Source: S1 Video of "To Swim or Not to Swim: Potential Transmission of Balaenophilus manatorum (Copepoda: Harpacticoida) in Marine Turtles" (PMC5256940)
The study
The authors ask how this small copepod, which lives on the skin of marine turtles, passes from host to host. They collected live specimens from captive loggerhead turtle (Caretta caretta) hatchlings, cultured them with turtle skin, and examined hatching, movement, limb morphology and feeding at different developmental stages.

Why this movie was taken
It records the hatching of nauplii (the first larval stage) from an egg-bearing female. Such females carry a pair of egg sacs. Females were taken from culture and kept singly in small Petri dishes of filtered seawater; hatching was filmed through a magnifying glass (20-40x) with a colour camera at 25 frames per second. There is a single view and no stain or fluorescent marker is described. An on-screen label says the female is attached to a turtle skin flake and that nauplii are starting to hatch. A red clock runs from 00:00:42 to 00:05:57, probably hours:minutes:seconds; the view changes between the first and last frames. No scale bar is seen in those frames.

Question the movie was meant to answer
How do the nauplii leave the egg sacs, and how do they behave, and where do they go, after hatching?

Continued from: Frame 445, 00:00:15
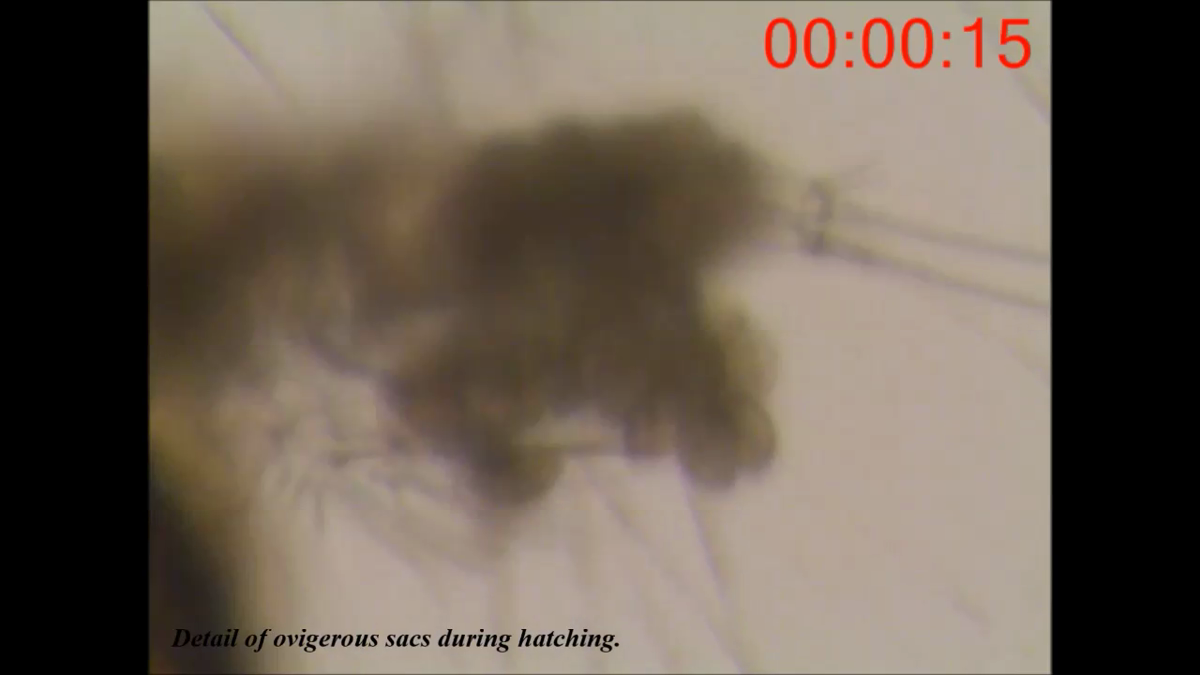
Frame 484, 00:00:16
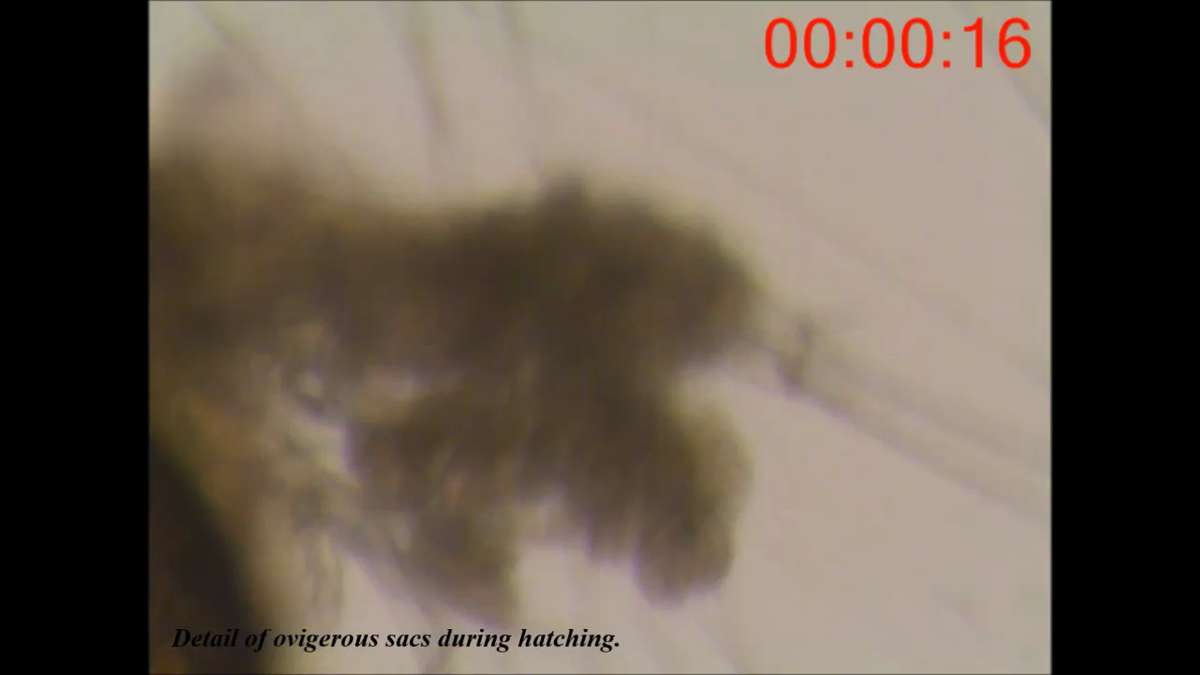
The mother now lowers her hind body steadily for a little over a second, carrying it well past where it lay before the jerk. Her tail branches tilt away from her back side and both sacs descend with them, each by more than an embryo's width, while the trunk nearer her head sinks much less. The tail does not slide back to its former position along the body axis, so this is a fresh downward bend as well as recovery. The movement is smoother than the jolt, which would fit opposing muscles, though water drag or settling could contribute.

On the back-side edge of the brood, one knob comes to stand prouder than the rounded embryos beside it, and it persists as the sac sinks. This may be a nauplius or swollen egg pushing outward, but rolling of the sac could also bring it into profile, and it makes no separate stroke.

In front of the brood, slender jointed outlines sharpen, probably the mother's legs and their setae. The nearby lobe stays dense and rounded like an embryo beside these thin, clear limbs, which favours its belonging to the brood, though a pale tapered shadow below it leaves a leg possible. The embryos stay attached, and none is seen to swim or crawl away.

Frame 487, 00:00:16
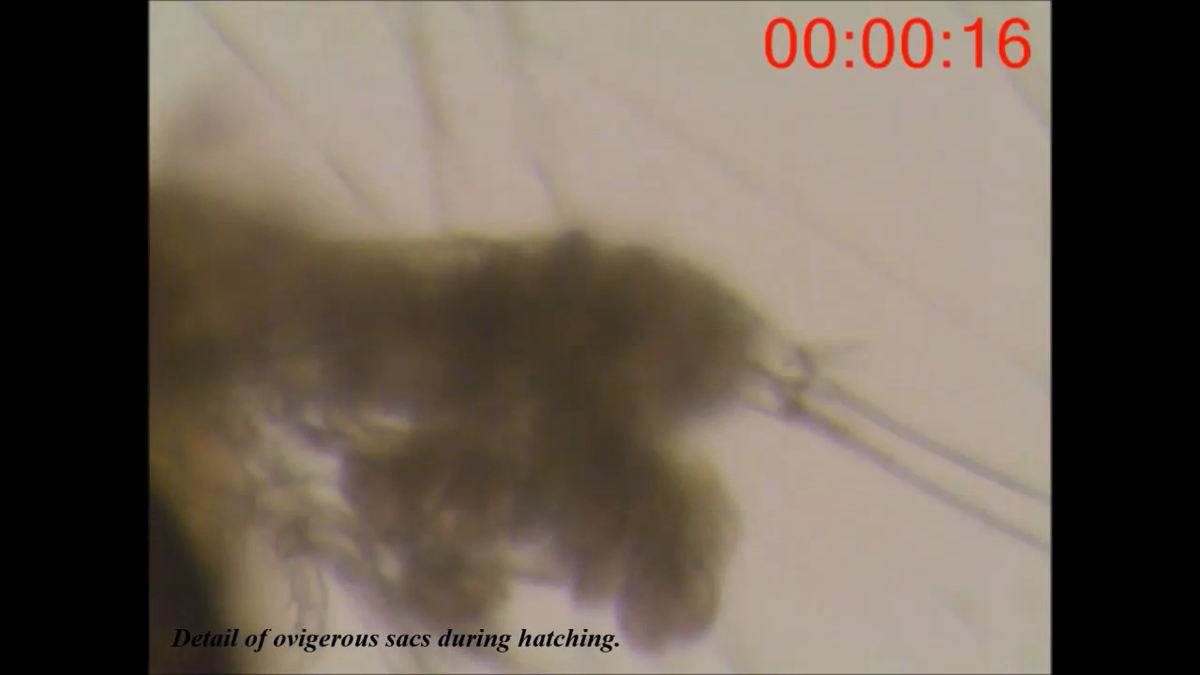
The mother and her brood sink together in this fraction of a second, and no nauplius leaves. Her trunk, both sacs and the dark body beside her all descend past fine filaments that stay put. This now looks more like the whole animal and its support shifting than the hind body alone swinging back, perhaps as she pulls on her attachment or water moves the preparation. Her tail end drops less than the trunk and sacs, so slight bending or tilting probably accompanies the shift.

The knob on the back-side edge keeps its place and size as it descends, with no stroke of its own, which weakens the idea of a larva actively pushing there. The rounded embryos at the rear tip stay attached. The tapered lobe looks blunter again, but through changing focus. Sharper focus also resolves curved, jointed-looking outlines ahead of the brood, supporting their identity as the mother's legs, and paired setae arising from her tail branches.

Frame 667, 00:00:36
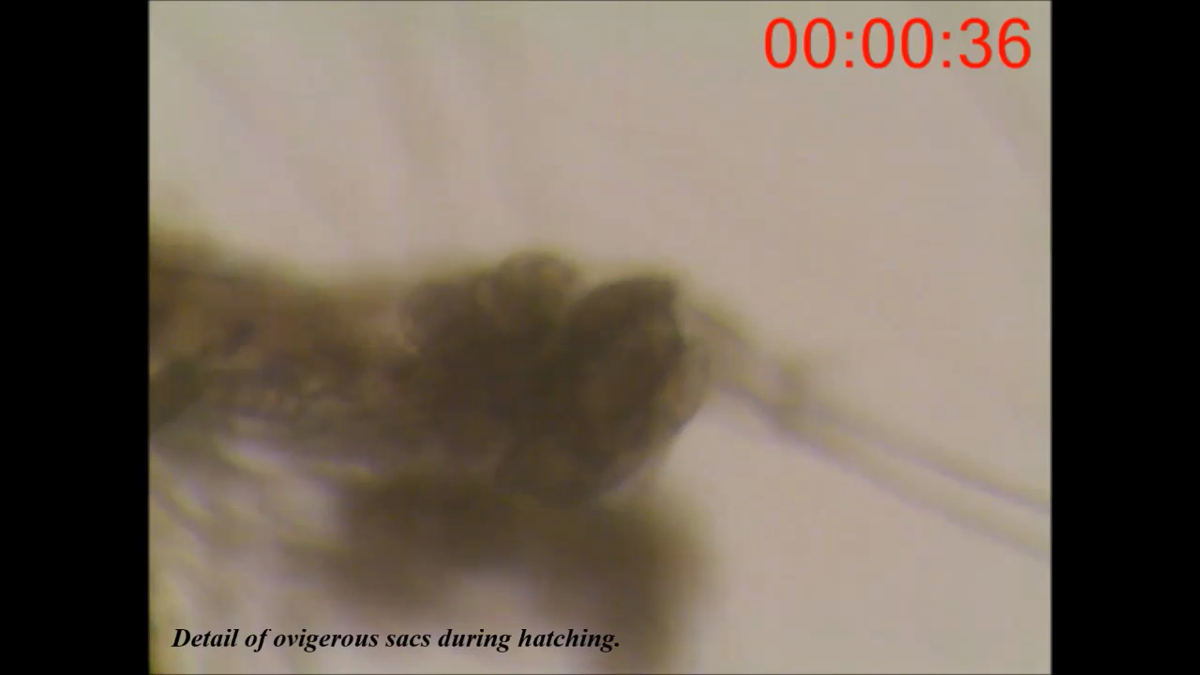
A single larva at the rear end of one egg sac now appears to be working its way out, the strongest evidence of active hatching in this side-on recording. The mother first sinks slightly farther with her brood attached; the clock then skips about 13 seconds, so the sacs' new arrangement cannot be traced. Over the next five seconds, the body at the sac's tail-facing corner rises into a narrow upright finger, broadens, hooks over toward the mother's tail, stands up, hooks over again, then settles back as a wide, blunt lobe. Her tail setae and the neighbouring embryos shift far less, so her flexing or rolling of the sac explains little of this; focus changes alter sharpness but not the bending.

Such repeated bend-and-return fits a nauplius flexing against a loosened egg covering while still anchored, though limbs and torn membrane remain unresolved. The embryo beside it on the back-side edge stands out as a clearer, pale-centred dome, perhaps swollen or simply better focused. No nauplius is seen to detach, and the mother's trunk stays nearly still after the skip, which favours effort by the larva over shaking by her.

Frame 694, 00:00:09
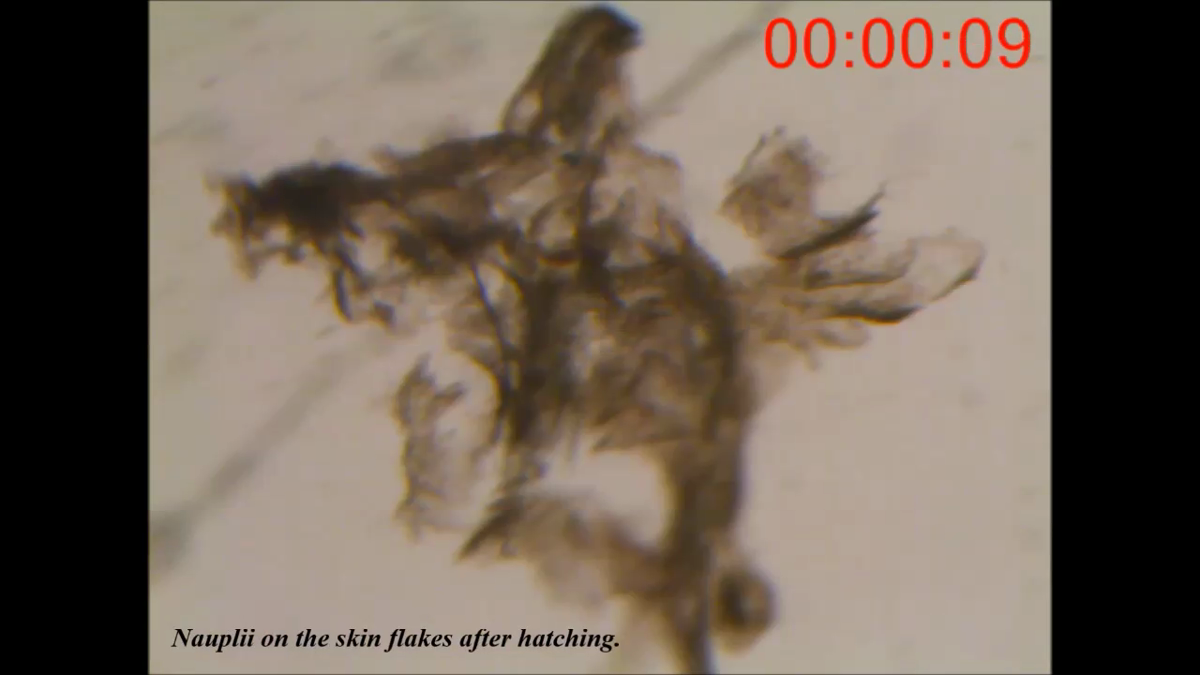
The story moves from hatching to where the young settle, although the release itself is still unseen. In the last second with the mother, the larva at the tail-facing corner of the sac draws its dark point back into a rounded dome, while her tail setae stay still. Along the underside of the same sac, a rounded lobe and a thin translucent edge come into view, perhaps a shifting embryo and loosened egg covering. This fits the bend-and-return effort continuing, with the larva still attached.

The recording then cuts, with a reset clock, to frayed, layered turtle skin. The label says nauplii are on it after hatching. A compact, dark-centred round body against the edge of one strand is the best candidate, but limbs are unresolved and one still view shows no movement. Folds in the skin could hide others. None is evident in open water, which fits larvae staying on skin, probably for grip and food, though how they got there was not filmed here.

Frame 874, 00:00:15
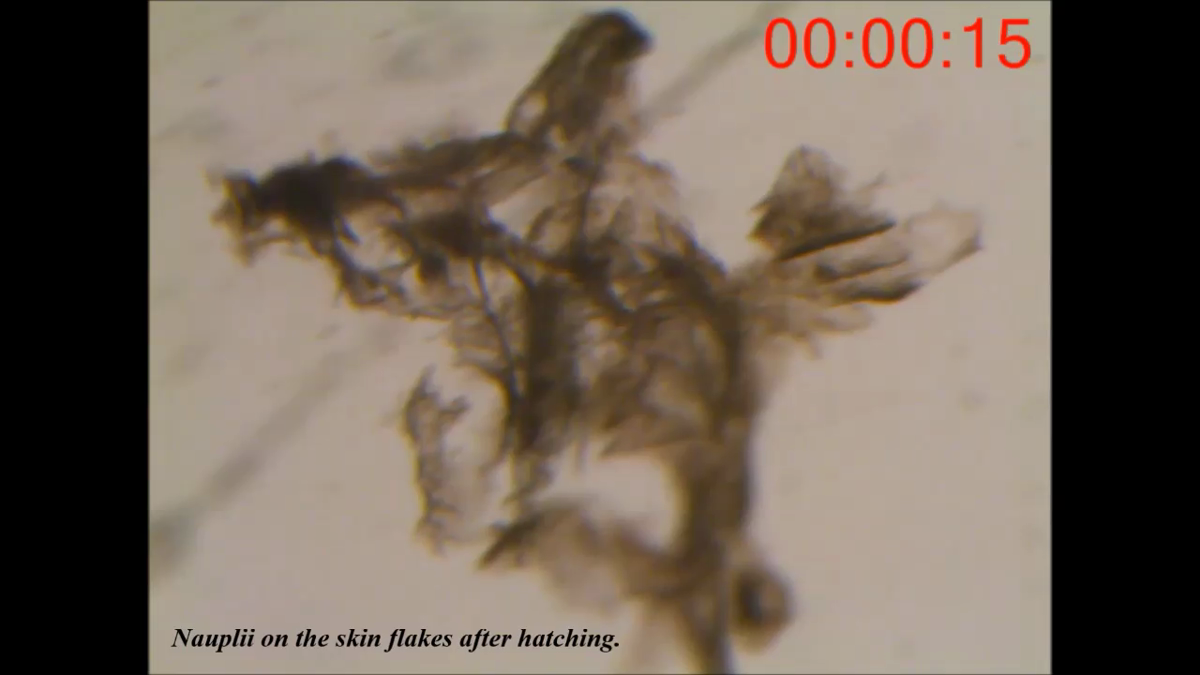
Something is moving the shed skin locally, and a nauplius crawling on or beneath it is a plausible but unproven cause. A small flake beside the frond-like strips holds nearly still for about three seconds. Its lower edge then begins to swing level, and within roughly the next second the whole flake drops against the strips, folding into a darker wedge before partly lifting and reopening. The strips next to it barely shift, so a uniform current explains this poorly, although a loosely hinged flake would respond to a weak eddy more readily than its neighbours.

The inner skin strands also rearrange slightly and the whole clump drifts a little, so several larvae could be tugging, or water could be stirring the preparation. The dark-centred round body rides along with its strand, with no visible limb stroke or crawling. That weakens it as the best candidate for an active nauplius, though a gripping larva could stay this still. None is seen swimming off the skin.

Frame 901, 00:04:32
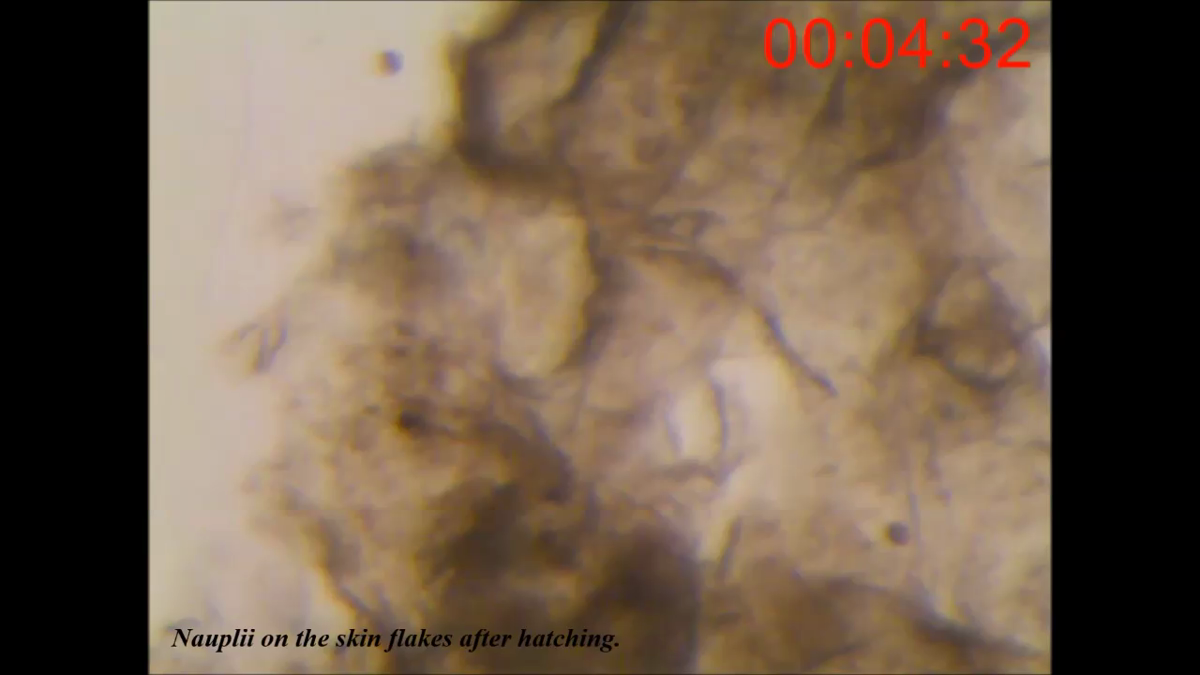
The hatched young are now sought at closer range on the skin, but no nauplius can be shown moving yet. For the rest of the earlier view, less than a second, the small flake keeps lifting off the frond-like strips and reopens almost to the position and shape it had before it dropped, while the dark-centred round body rides with its strand. So reversible a swing fits a loose flap rocking on a hinge in moving water at least as well as a larva pushing it, so a crawling nauplius remains only one explanation.

The movie then cuts to an enlarged sheet of flaking skin, so this may be another piece. Its overlapping layers, raised edges and gaps would offer small larvae grip, shelter and probably food. Two compact dark bodies of similar size stand out, one over the skin and one in the water just off its edge. Either could be a nauplius, but they could equally be debris, and neither shows limbs. A rounded, dark-rimmed outline farther in on the skin may be a larva or a curled fold. Only independent movement will separate them.

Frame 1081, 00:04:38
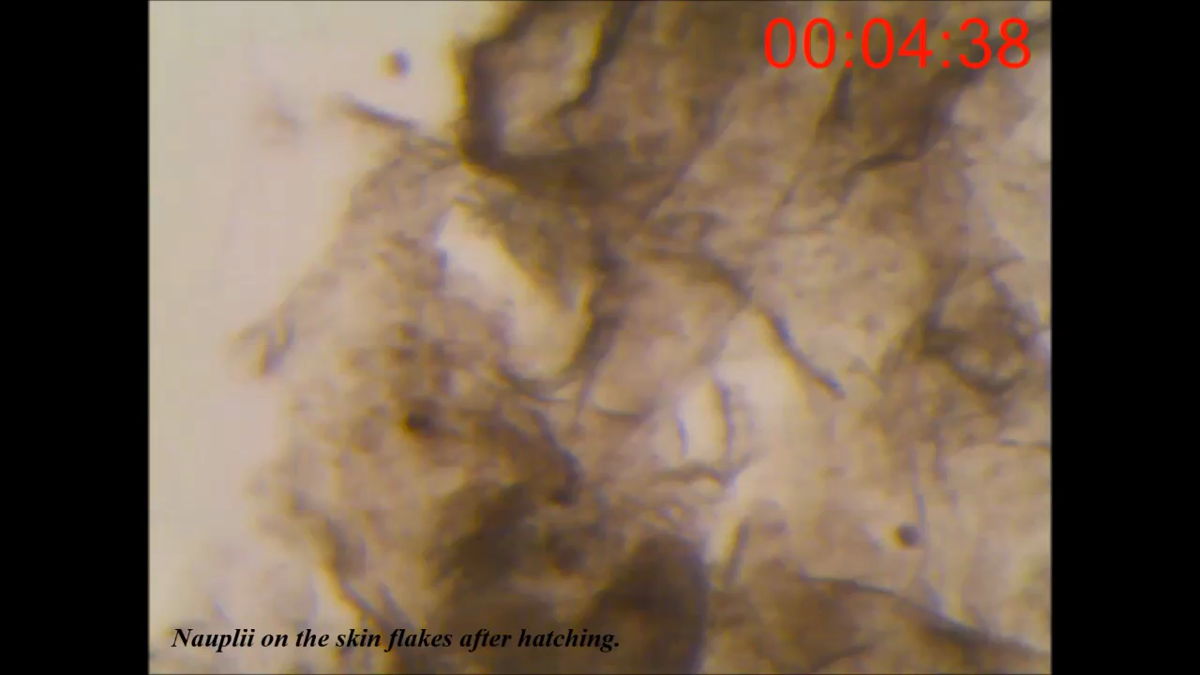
A thin flap of shed skin is being pulled or pushed about locally, and a nauplius crawling beneath it is a plausible cause, though no larva can be identified. Over about six seconds, a dark, grainy patch near the flake's water-facing margin becomes wrinkled and then extends inward under the thick raised fold. Between the third and fourth seconds it swings across the upper part of the pale window, and a slit then widens beside it. Meanwhile, a slender projection comes to stand out from the margin, perhaps the flap's edge turned sideways.

The surrounding ridges shift only slightly together, so drift of the whole preparation cannot explain this. A weak eddy lifting a loose flap still could. The grainy patch may be a larva's body or just folded skin, as no limbs are resolved.

Both compact dark bodies move only with the preparation, and the dark-rimmed outline stays put, so all three are weaker candidates for active nauplii. None is seen swimming away.

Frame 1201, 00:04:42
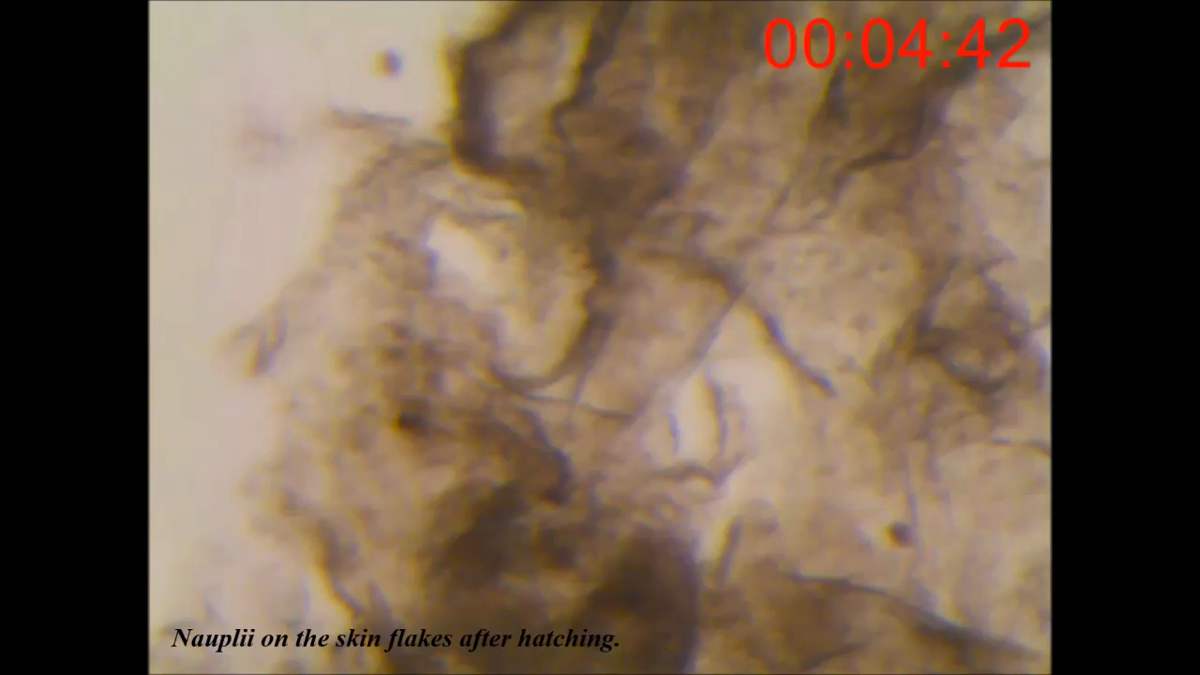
A grainy body or flap now withdraws from the pale window in the skin and shifts inward beneath the thick raised fold, which strengthens the case for a nauplius crawling between the layers. For the first second or two, the edge facing the window turns from smooth to jagged, with short projections. The dark material then thins out of the window while a darker, rounded patch builds up on the other side of the fold, and it is still there at the end. Such a transfer would fit a larva pulling itself along with its limbs, and the projections could be limbs or setae, but no body plan is resolved. A torn flap folding back could look the same.

The slender projection at the water-facing margin swings level, so the loose skin probably moves with whatever is beneath it. Neighbouring ridges and both compact dark bodies share only a slight drift. Nothing swims off, which fits a larva that stays within the skin.

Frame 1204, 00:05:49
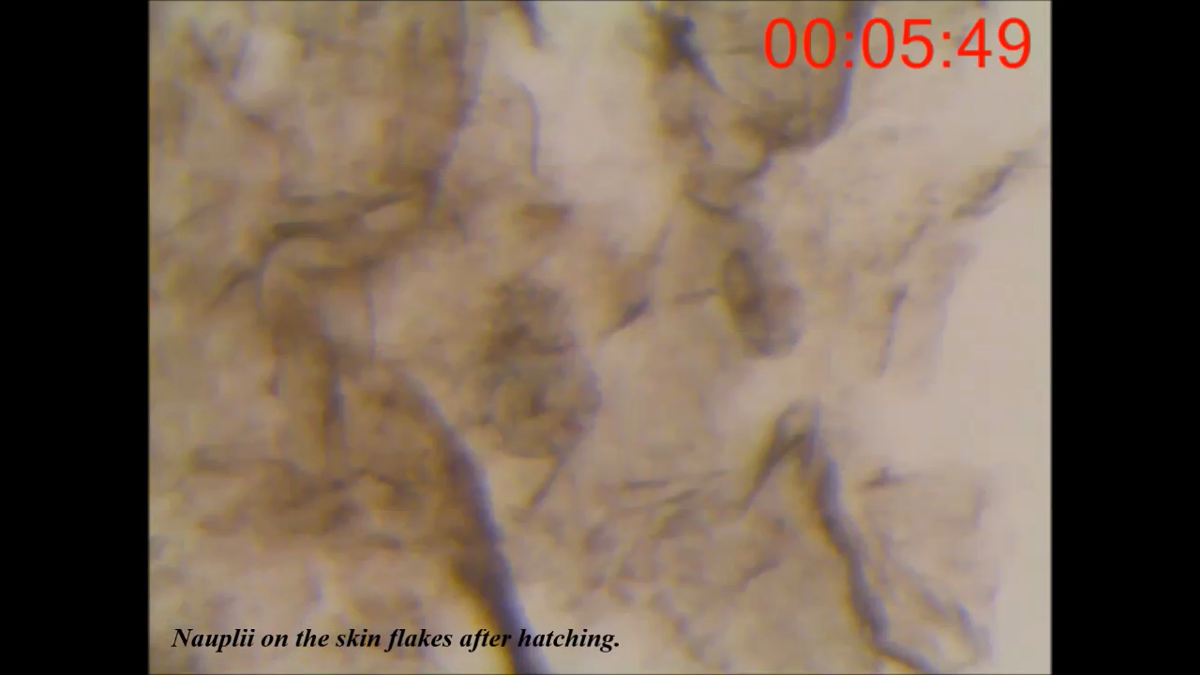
The young now appear to lie on the turtle skin itself, and this view offers the best nauplius-like candidates so far. The clock jumps just over a minute and the view has cut to another area of flaking skin, so the body or flap that slid beneath the fold cannot be followed and its identity stays open.

Between the skin's ridges lies a grainy mass set off from the smoother sheet around it, a smaller lobe joined to a broader, rounded one with a notch between them. It may be one large larva or two lying partly on each other. Copepod nauplii are typically compact, unsegmented ovals with three pairs of limbs, so the rounded lobes fit. Thin straight projections near the margin could be limbs or setae, but might equally be creases in the skin. A smaller, dark-rimmed oval at the tip of a neighbouring strip could be another larva or a curled fold.

A larva lying flat on the skin would probably gain grip and food there. No swimming nauplius is evident in the adjoining water, but movement across the skin is still needed to confirm any candidate.

